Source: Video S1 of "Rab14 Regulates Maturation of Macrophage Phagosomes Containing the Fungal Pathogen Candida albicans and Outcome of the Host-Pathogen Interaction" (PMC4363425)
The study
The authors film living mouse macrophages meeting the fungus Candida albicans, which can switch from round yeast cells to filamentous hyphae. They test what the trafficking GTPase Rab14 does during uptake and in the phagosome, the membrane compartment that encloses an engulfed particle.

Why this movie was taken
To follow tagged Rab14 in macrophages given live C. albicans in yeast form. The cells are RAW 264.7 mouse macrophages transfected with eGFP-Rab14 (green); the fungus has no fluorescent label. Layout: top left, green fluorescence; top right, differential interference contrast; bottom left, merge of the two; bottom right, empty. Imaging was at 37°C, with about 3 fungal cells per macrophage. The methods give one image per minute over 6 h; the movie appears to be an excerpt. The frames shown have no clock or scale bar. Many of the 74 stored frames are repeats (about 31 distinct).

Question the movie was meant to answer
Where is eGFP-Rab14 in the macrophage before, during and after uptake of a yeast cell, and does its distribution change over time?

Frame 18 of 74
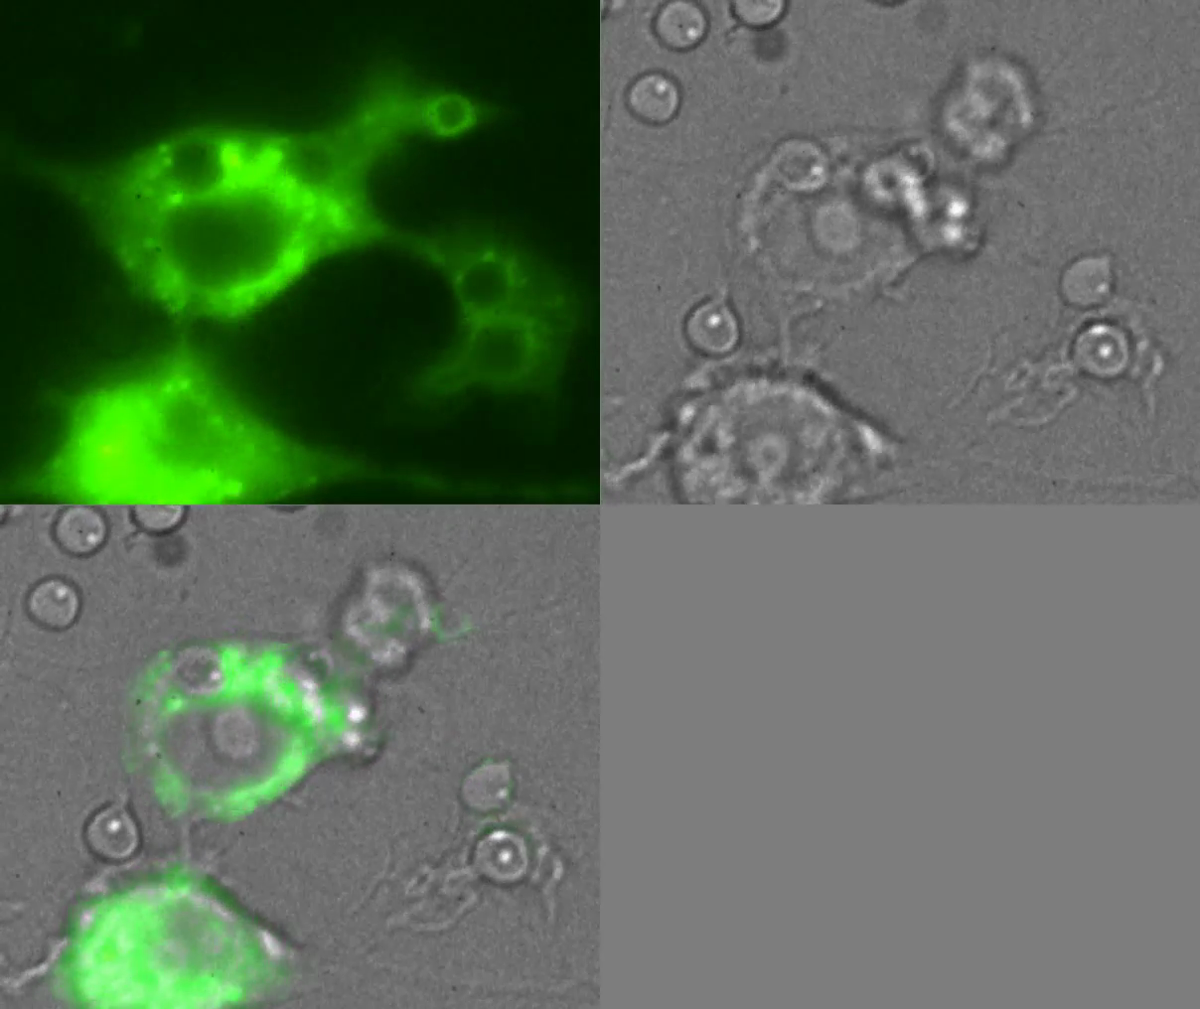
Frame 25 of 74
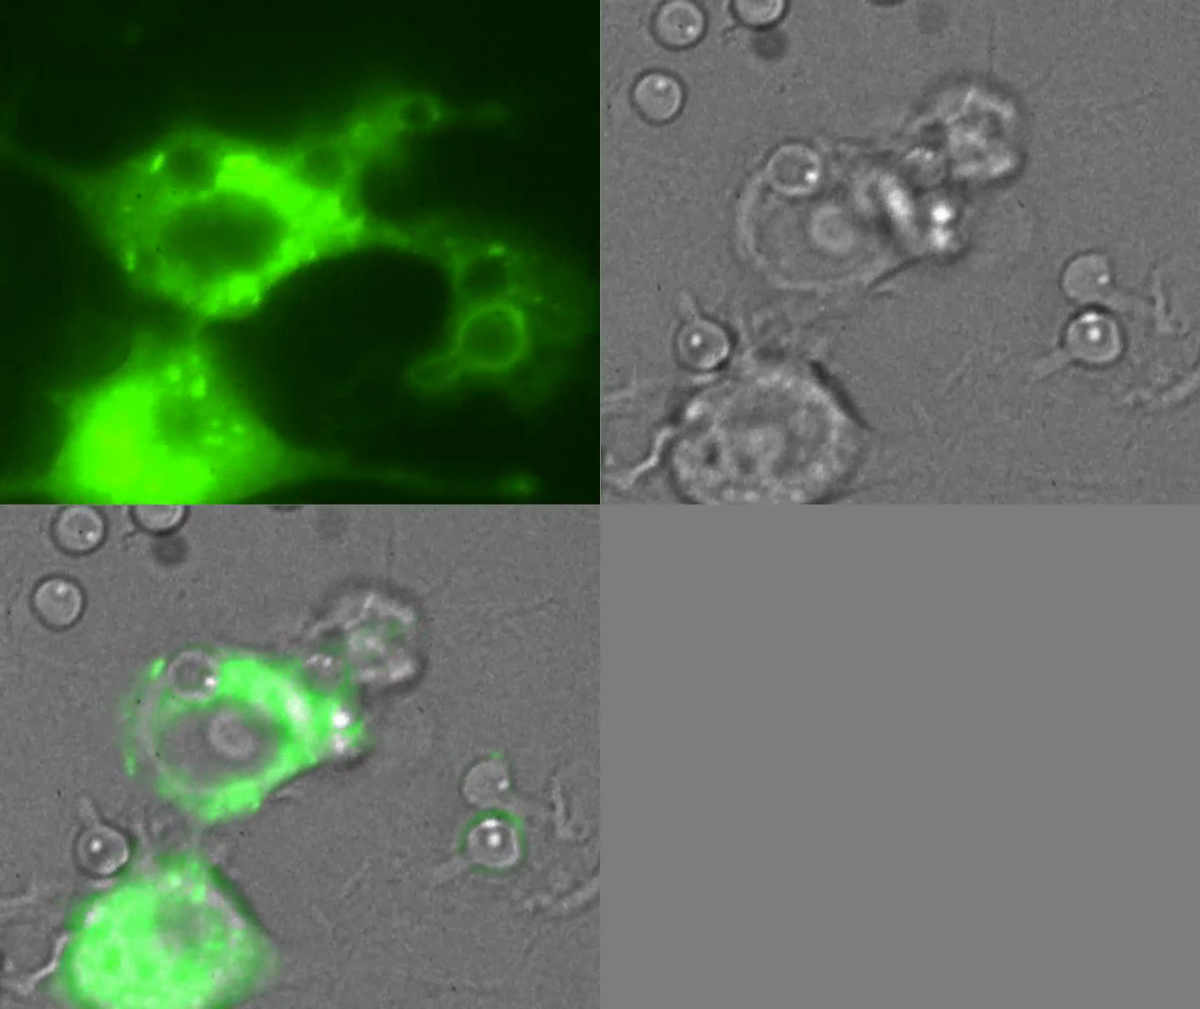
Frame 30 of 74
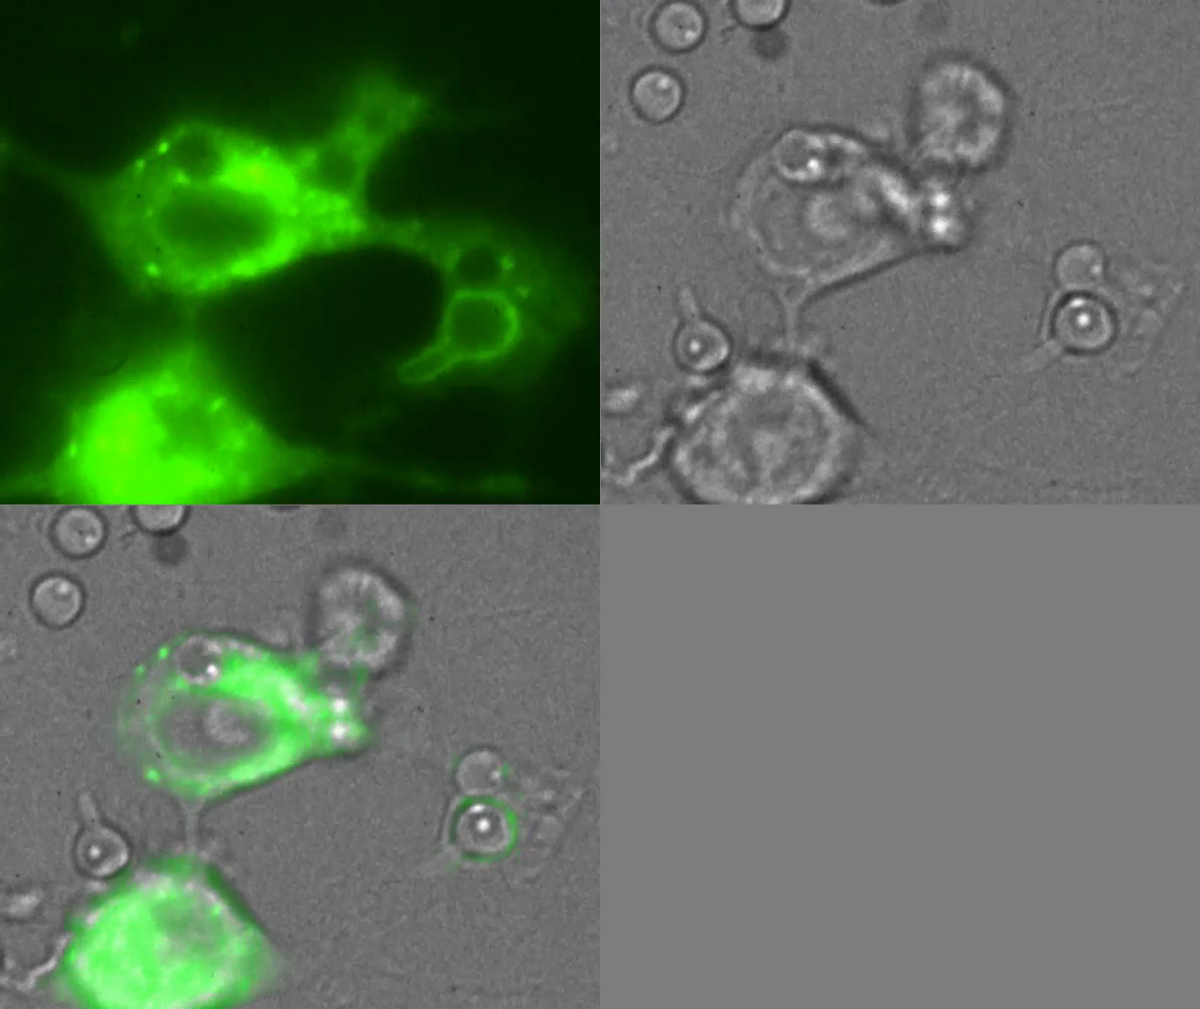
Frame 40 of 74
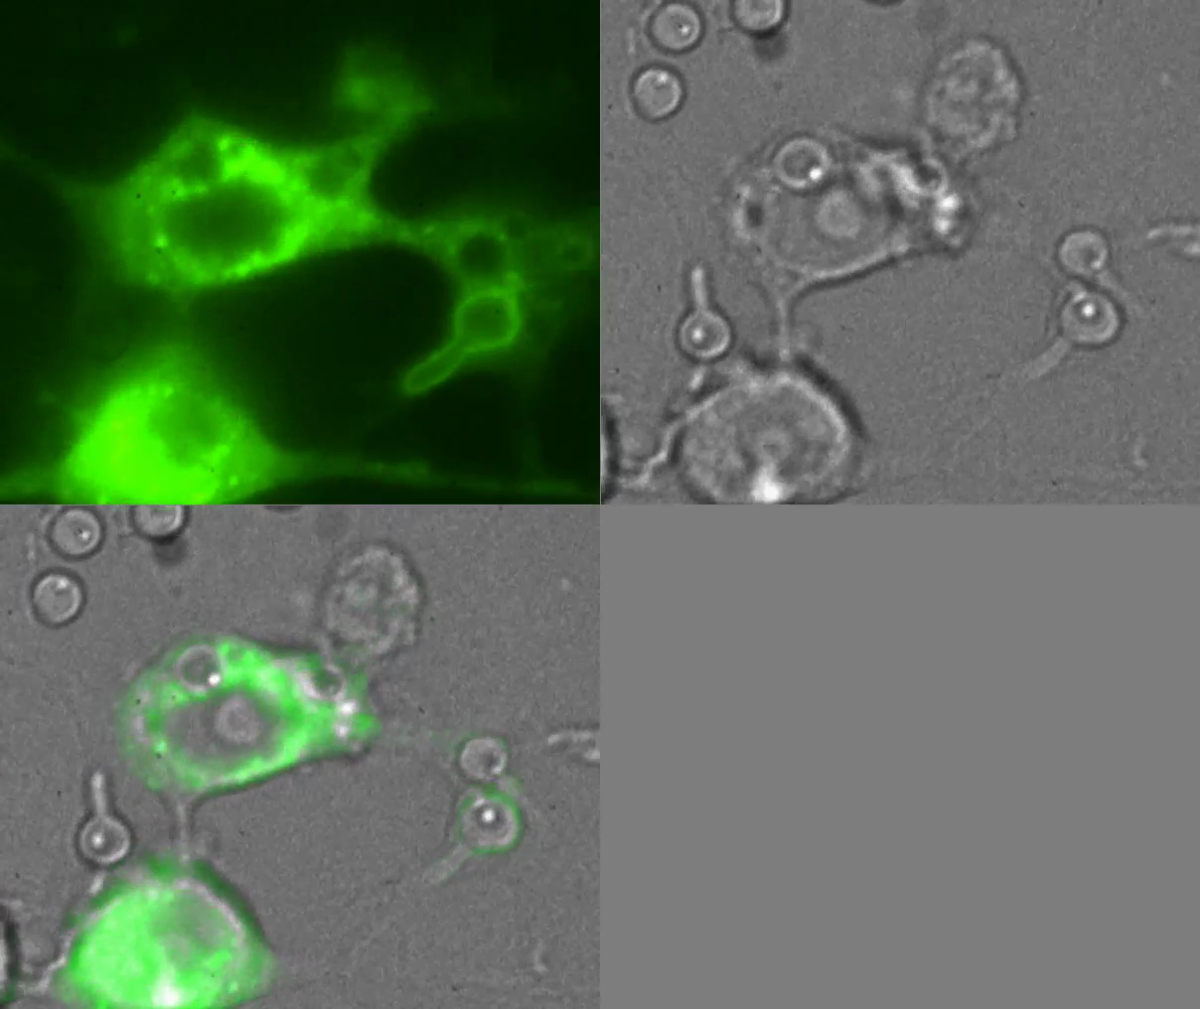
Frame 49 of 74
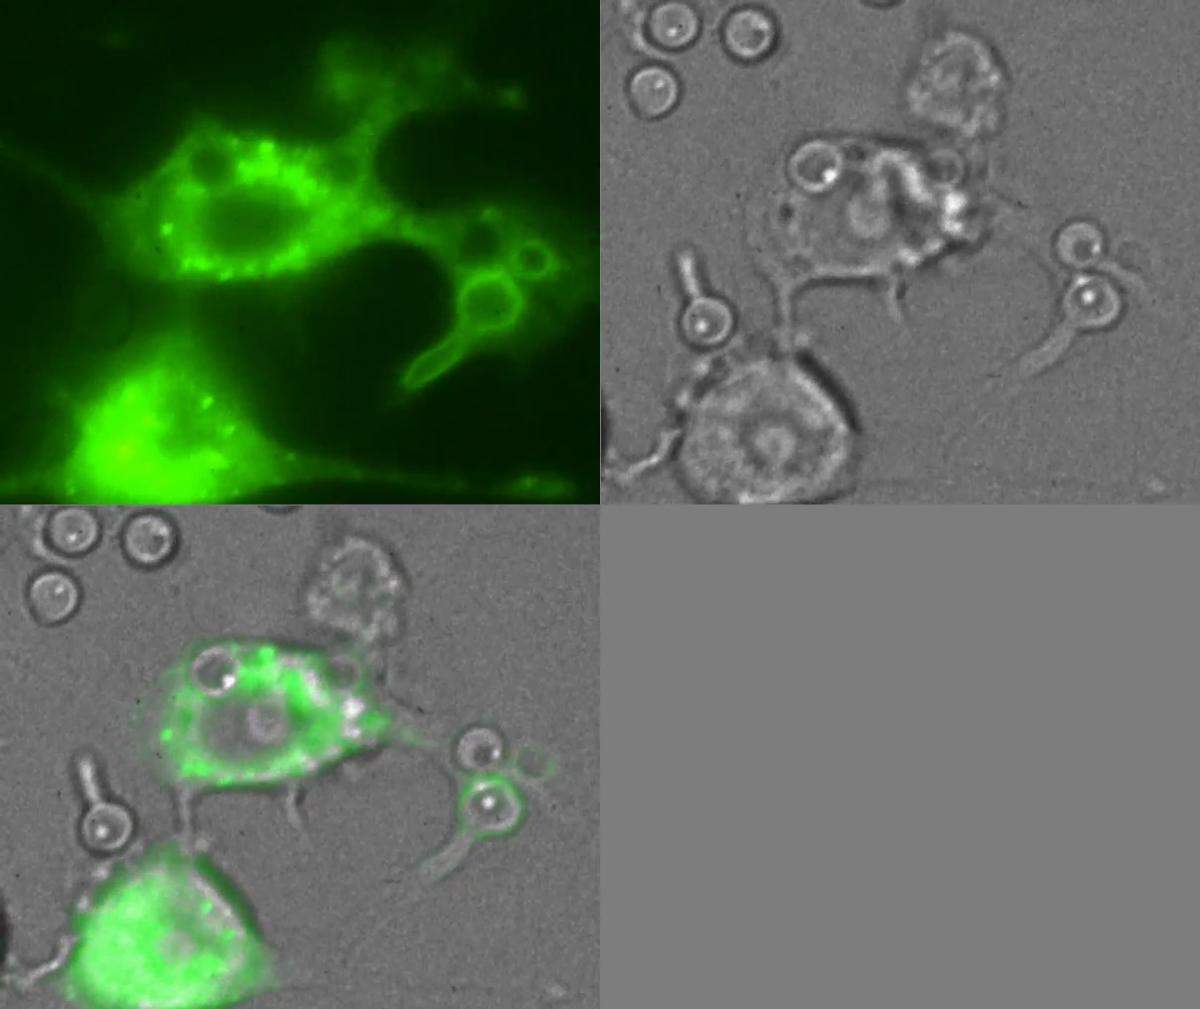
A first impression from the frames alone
Three different Rab14 coats all end by breaking into discrete bright puncta. Seen: the first phagosome's ring gives way to a few bright puncta on its edge, the small vacuole's ring collapses into separate puncta, and the second phagosome's continuous coat becomes a thin outline studded with puncta. Inference: simple GTP hydrolysis and release to the cytosol should dim a coat evenly, whereas retrieval through recycling carriers or Rab domains would condense it into spots. The repeat on three vacuoles points to membrane retrieval as one exit route. The alternative is that unrelated endosomes are already docked and only become visible once the coat fades.

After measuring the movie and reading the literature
Fading Rab14 coats leave bright dots behind
On the three swallowed fungal cells that could be followed in two movies, the even Rab14 shell gave way to a rim with a few bright Rab14 dots; whether the dots are pieces of the shell or separate vesicles was not tested.

The decisive test, following photoactivated Rab14 from the coat, cannot be run on these files, and no dot was tracked leaving a phagosome. What follows is what can be seen.

A macrophage that swallows Candida briefly coats the new phagosome with Rab14. On 3 of 3 fungal phagosomes measured, in two cells and two movies, that even coat gave way to a rim with a few bright dots. Here, the first phagosome is a smooth ring at frame 17 and a low, dotted rim by frame 21. On the second, clean-sector coat height falls from 63 to 5 between frames 52 and 62, with weak dots during fading and stronger ones at frames 66-73. In sm1, rim unevenness rises from about 0.06 to about 0.5.

Only 2 of 4 ringed vacuoles in this movie fit. The small vacuole is beaded from the start and shrinks to a bright blob. An upper-right ring dims without obvious dots, though its unevenness rises a little. The inactive Rab14 movie has no coat and the Rab7 movie is not testable.

Several measurements limit the claim. Single spots of 33-52 grey levels sit on the first rim at frames 9-13, and weak ones on the second coat. An unselective count of rim maxima falls after coat loss, although ring ripple inflates the earlier count. The second coat partly rebounds at frames 64-66.

Where did the coat go? Dots gained about 17% of the signal lost by the first phagosome and 3%, later 15%, of that lost by the second. In sm1, signal near the rim exceeds the earlier coat maximum more than twofold, with many dots toward the cell body. Both suggest that Rab14 vesicles arrive or linger while most coat Rab14 leaves unseen; I put this at about 55%. But dots coincide with fading, and injected dots were found 3 of 3 on intact coats lacking native ones (frames 17, 46-50), so simple unmasking is not enough. Retrieval stays possible at about 25%; fast carriers would be missed.

Fig 1B is this movie, most likely Video S2 rather than S1, and already shows the dots. The text read times the coat without discussing them. The nearest published case is small Rab7 and SnxA vesicles clustering on Dictyostelium phagosomes. What remains new is this sequence for Rab14 on three fungal phagosomes.

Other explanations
Retrieval of phagosomal Rab14 into buds or carriers (first reader): about 25%. For: dots coincide with fading; Rab14-positive buds marked by Vps26B are known (PMC10987540). Against: small share of the lost signal; maxima beyond the earlier coat in sm1. Untested directly.
Pre-docked endosomes merely unmasked: about 10% as the sole cause. For: some spots are present on intact coats (f9-13, f25-52) and nearby. Against: at f17 and f46-50 injected 35-60-level dots were found 3/3 where none were native.
Artefact (focus, bleaching, scaling, compression): about 5%. Mean green stays 70-78 and saturation is 0.06% or less; DIC looks sharp; the change recurs in sm1. Focus shifts in single images cannot be excluded in one plane. Unknown display gamma makes the budget rough.

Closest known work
Nearest, PMC13143211 (passages opened): Dictyostelium phagosomes with small Rab7 and SnxA vesicles that cluster, dock and fuse, shown by variance along the rim. Similar look; differs in Rab, organism and stage (delivery). Left as new: only the coat-to-dots sequence for Rab14 on 3 fungal phagosomes in macrophages.
PMC10987540 (passages opened): Rab14-positive early-endosome buds with Vps26B as Rab14 effector, HEK293 cells; not phagosomes.
PMC2796722 (passages opened): V-ATPase retrieved by vesiculation from yeast phagosomes, live, Dictyostelium; different protein, much later stage.
PMC7793786 (passages opened): Rab14/IRAP endosomes join new phagosomes in dendritic cells; no live coat-to-dot sequence in the passages read.
PMC4363425 (source, passages opened): times the coat; its figures show the dots without comment in the text read.

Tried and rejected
Whole-rim peaks were set aside because each phagosome abuts the other or the bright cell body; clean sectors were used. Counting all local maxima ran against the claim but is confounded by ring ripple. The small vacuole was dropped because it shrinks to a blob. A claim that coat loss precedes the dots on phagosome 2 was withdrawn because weaker dots appear during fading. The Rab7 movie was unusable because of bright cytosol. Dots were not tracked, since about one image per minute leaves identities ambiguous.

